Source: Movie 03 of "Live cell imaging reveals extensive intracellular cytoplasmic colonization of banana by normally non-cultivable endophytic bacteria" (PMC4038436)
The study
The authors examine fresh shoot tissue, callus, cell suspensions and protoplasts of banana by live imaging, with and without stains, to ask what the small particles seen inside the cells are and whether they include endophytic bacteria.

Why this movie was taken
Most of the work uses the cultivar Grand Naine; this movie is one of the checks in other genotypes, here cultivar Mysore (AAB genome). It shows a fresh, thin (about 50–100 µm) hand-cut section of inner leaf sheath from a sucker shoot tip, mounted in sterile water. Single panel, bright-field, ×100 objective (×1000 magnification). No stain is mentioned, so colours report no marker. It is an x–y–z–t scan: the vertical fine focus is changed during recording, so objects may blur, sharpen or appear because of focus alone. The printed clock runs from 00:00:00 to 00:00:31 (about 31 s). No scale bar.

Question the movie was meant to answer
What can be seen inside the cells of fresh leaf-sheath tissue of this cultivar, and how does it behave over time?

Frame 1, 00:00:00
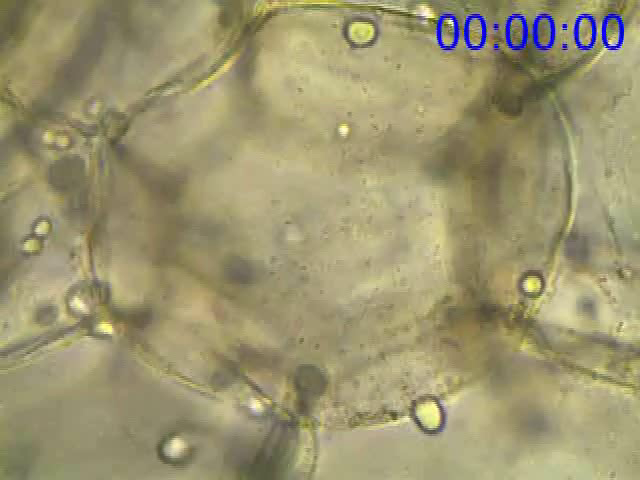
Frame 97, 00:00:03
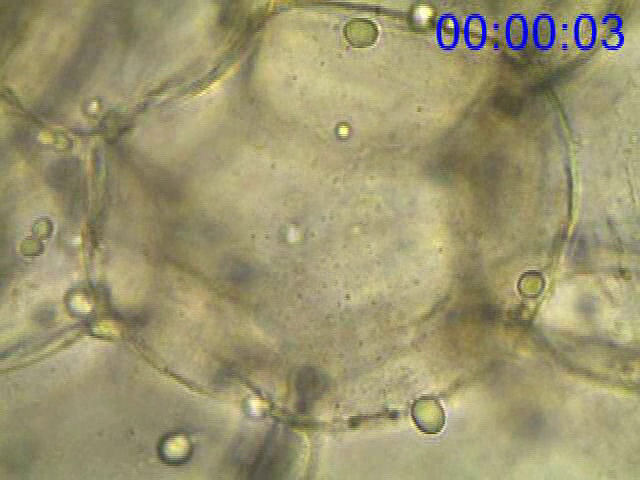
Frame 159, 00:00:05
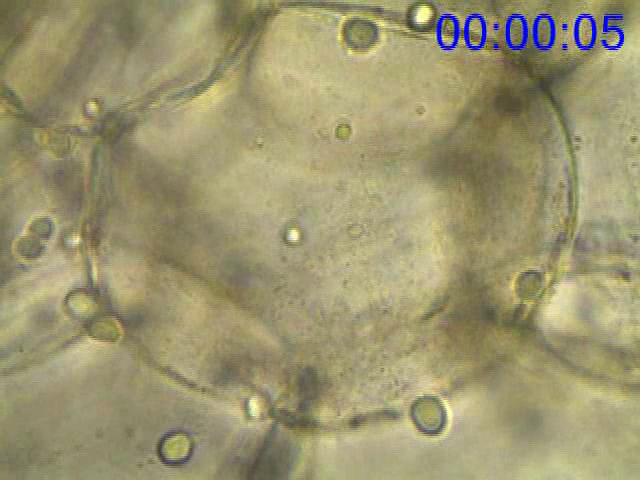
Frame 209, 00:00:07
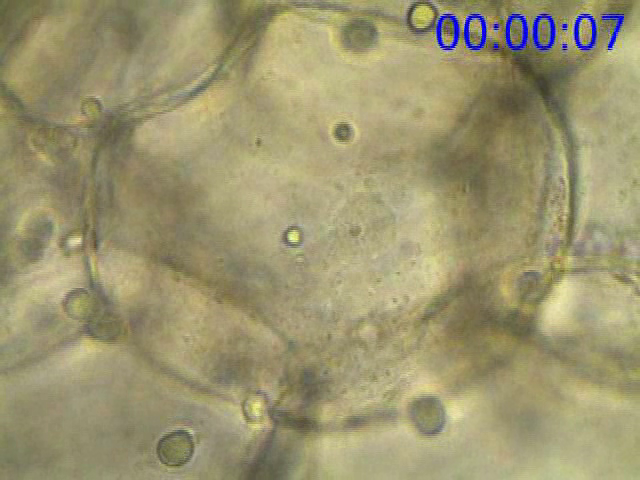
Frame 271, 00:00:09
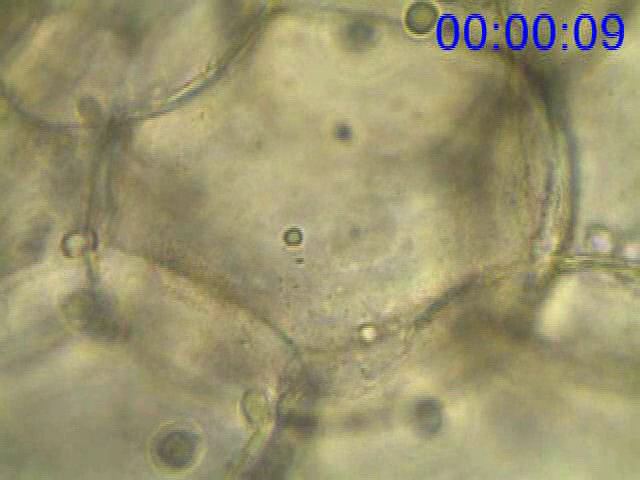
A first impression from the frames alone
Free and held tiny particles coexist in one cell, with a sharp spatial boundary. Seen: when focus rests (opening second, near 00:25, and about 00:27 to 00:31), dots across mid-cell rearrange while granules on the lower wall and slope keep their pattern. When focus returns to the opening plane at 00:15, the held pattern recurs and the mid-cell pattern does not. Inference: one compartment is fluid (vacuolar sap, or the lumen of an opened cell) and the other is gel-like cytoplasm or a wall-attached layer. Alternatively, two kinds of particle occur and only one adheres. If intact cells show this, many particles inside the vacuole would be unexpected for ordinary mitochondria, and would point to vacuolar bodies, released organelles or bacteria.

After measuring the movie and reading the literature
Free and fixed specks inside one banana cell
In the one banana leaf-sheath cell measured, tiny specks in the middle jiggle at random while specks on the lower wall stay put, with a gradual change between the two; what the specks are, and whether the cell is intact, was not tested.

The first reader was right that this cell holds two kinds of behaviour, and wrong that a sharp line separates them. This is one cell; what the specks are, and whether the cell is intact, is untested because nothing is stained.

While focus rested, dark specks in the middle of the cell wandered and granules on the lower wall did not. At the end of the movie 122 of 137 tracked mid-cell specks were mobile, against 0 of 22 on the lower wall. The opening second and the rest near 25 s agree. When focus returned to the opening plane near 15 s, the wall pattern matched at 0.96, mid-cell at only 0.43-0.49. The field did not drift. Shuffling frames leaves 10 mid-cell tracks instead of 137, but 53 instead of 65 on the wall.

The boundary is graded: the mobile share falls from 0.73 to zero over about 60 pixels, with both kinds together on the lower slope. Straight edges in difference maps follow the compression grid. A tilted wall crossing the focal plane could give the gradient (inference).

The motion looks passive. In 72 longer tracks mean square displacement rises almost linearly for 0.8 s, without directional memory or drift; swimming bacteria in Movie 2 rise faster than linearly, though they were linked with wider settings. Some results do not fit simple diffusion: median displacement rises less than linearly, steps are heavier-tailed than Gaussian, and the few specks on the left are not mobile. Only 27 of 276 tracks outside the cell were mobile, against mounting water as the source, but the depth test was uninformative. On a borrowed scale, diffusion is ten to twenty times slower than in water, tentatively.

The best reading, an inference, is Brownian motion in a fluid interior, vacuole or disturbed lumen, beside a fixed parietal layer. Vacuolar particles need not be bacteria: lace plant organelles do the same, though there motion stops after tonoplast rupture.

No other movie opened gives a clear zoned repeat (0 of 5); Movie 1 leans that way weakly, and Movies 4 and 8 show mainly held dots. The source paper already reports motile and static particles, more motion in cut cells, and pressure freeing static granules; none of Figures 1-5 shows this section. Later papers repeat the split in other species. Only the measurement is new. Stains for vacuole membrane, DNA and viability in one still plane, in several cells, would decide.

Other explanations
1. Actively swimming bacteria as the usual mid-cell behaviour (about 3%). Movie 2 swimmers: MSD 7.6 to 66 px2 over 1-5 steps, step correlation +0.16, v -0.03 here. Caveat: Movie 2 used a wider linking radius (8 v 4.5 px), a lower threshold, and a window with steadier focus not guaranteed (0.83); the narrow gate can lose fast swimmers here. Non-swimming bacteria are not excluded.
2. Two particle kinds, only one adhesive (about 15%; compatible with the main reading): no marker separates them; no convincing switching, but tracks are short.
3. Mounting water above or below the section (about 7%): such dots should also cover neighbouring cells; 27 of 276 outside tracks were mobile v 122 of 137 mid-cell. The depth test failed to place the mobile layer, so this is lateral evidence only. Water inside an opened cell belongs to the main reading.
4. Focus change or drift (under 3%): focus correlation 0.98-0.99 within rests, shift 0.2 px or less; held dots are the internal control.
5. Codec: makes the rectangular map edges and some static texture, not the trackable dots, which pass the shuffle control. Re-encoding was not tested.
6. Motor-driven streaming (about 3%): would give directed runs or drift; none in 0.8 s.

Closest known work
Nearest: PMC4038436 (source, opened): the same free and static or adhering split in words; no tracking or within-cell map.
PMC7912260 (passages opened): cell cultures with motile and static particles, vacuolar particles, peripheral ones adhering to the plasma membrane, pressure freeing static cells. Differs in species; no displacement analysis in the passages read.
PMC8967353 (passages opened): over 100 genera classed by motile and non-motile particles; no tracking in the passages read.
PMC3466136 (passages opened): lace plant organelles in Brownian motion inside the vacuole, less in non-dying cells, ceasing after tonoplast rupture. Differs in species, particle size and setting; shows that vacuolar particles need not be bacteria. Its cessation after rupture is a point against a simple 'ruptured cell gives motion' reading.
Left as new: only the displacement measurement and the roughly 4 um graded transition in one cell.

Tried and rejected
Lag correlation on large zones: dominated by bright beads and fixed texture, not used alone. Temporal-variance maps: rectangular edges traced to codec blocks. Dot count against focus depth: 45-123 per frame across the sweep, mixing in wall texture, so it does not place the mobile layer. Windows at indices 300 and 145: focus moving, wall dots falsely look mobile. Mobile-only MSD in a check is selected on mobility; a check tracks used instead. Free-held switching: 8 of 406 candidates, none convincing.

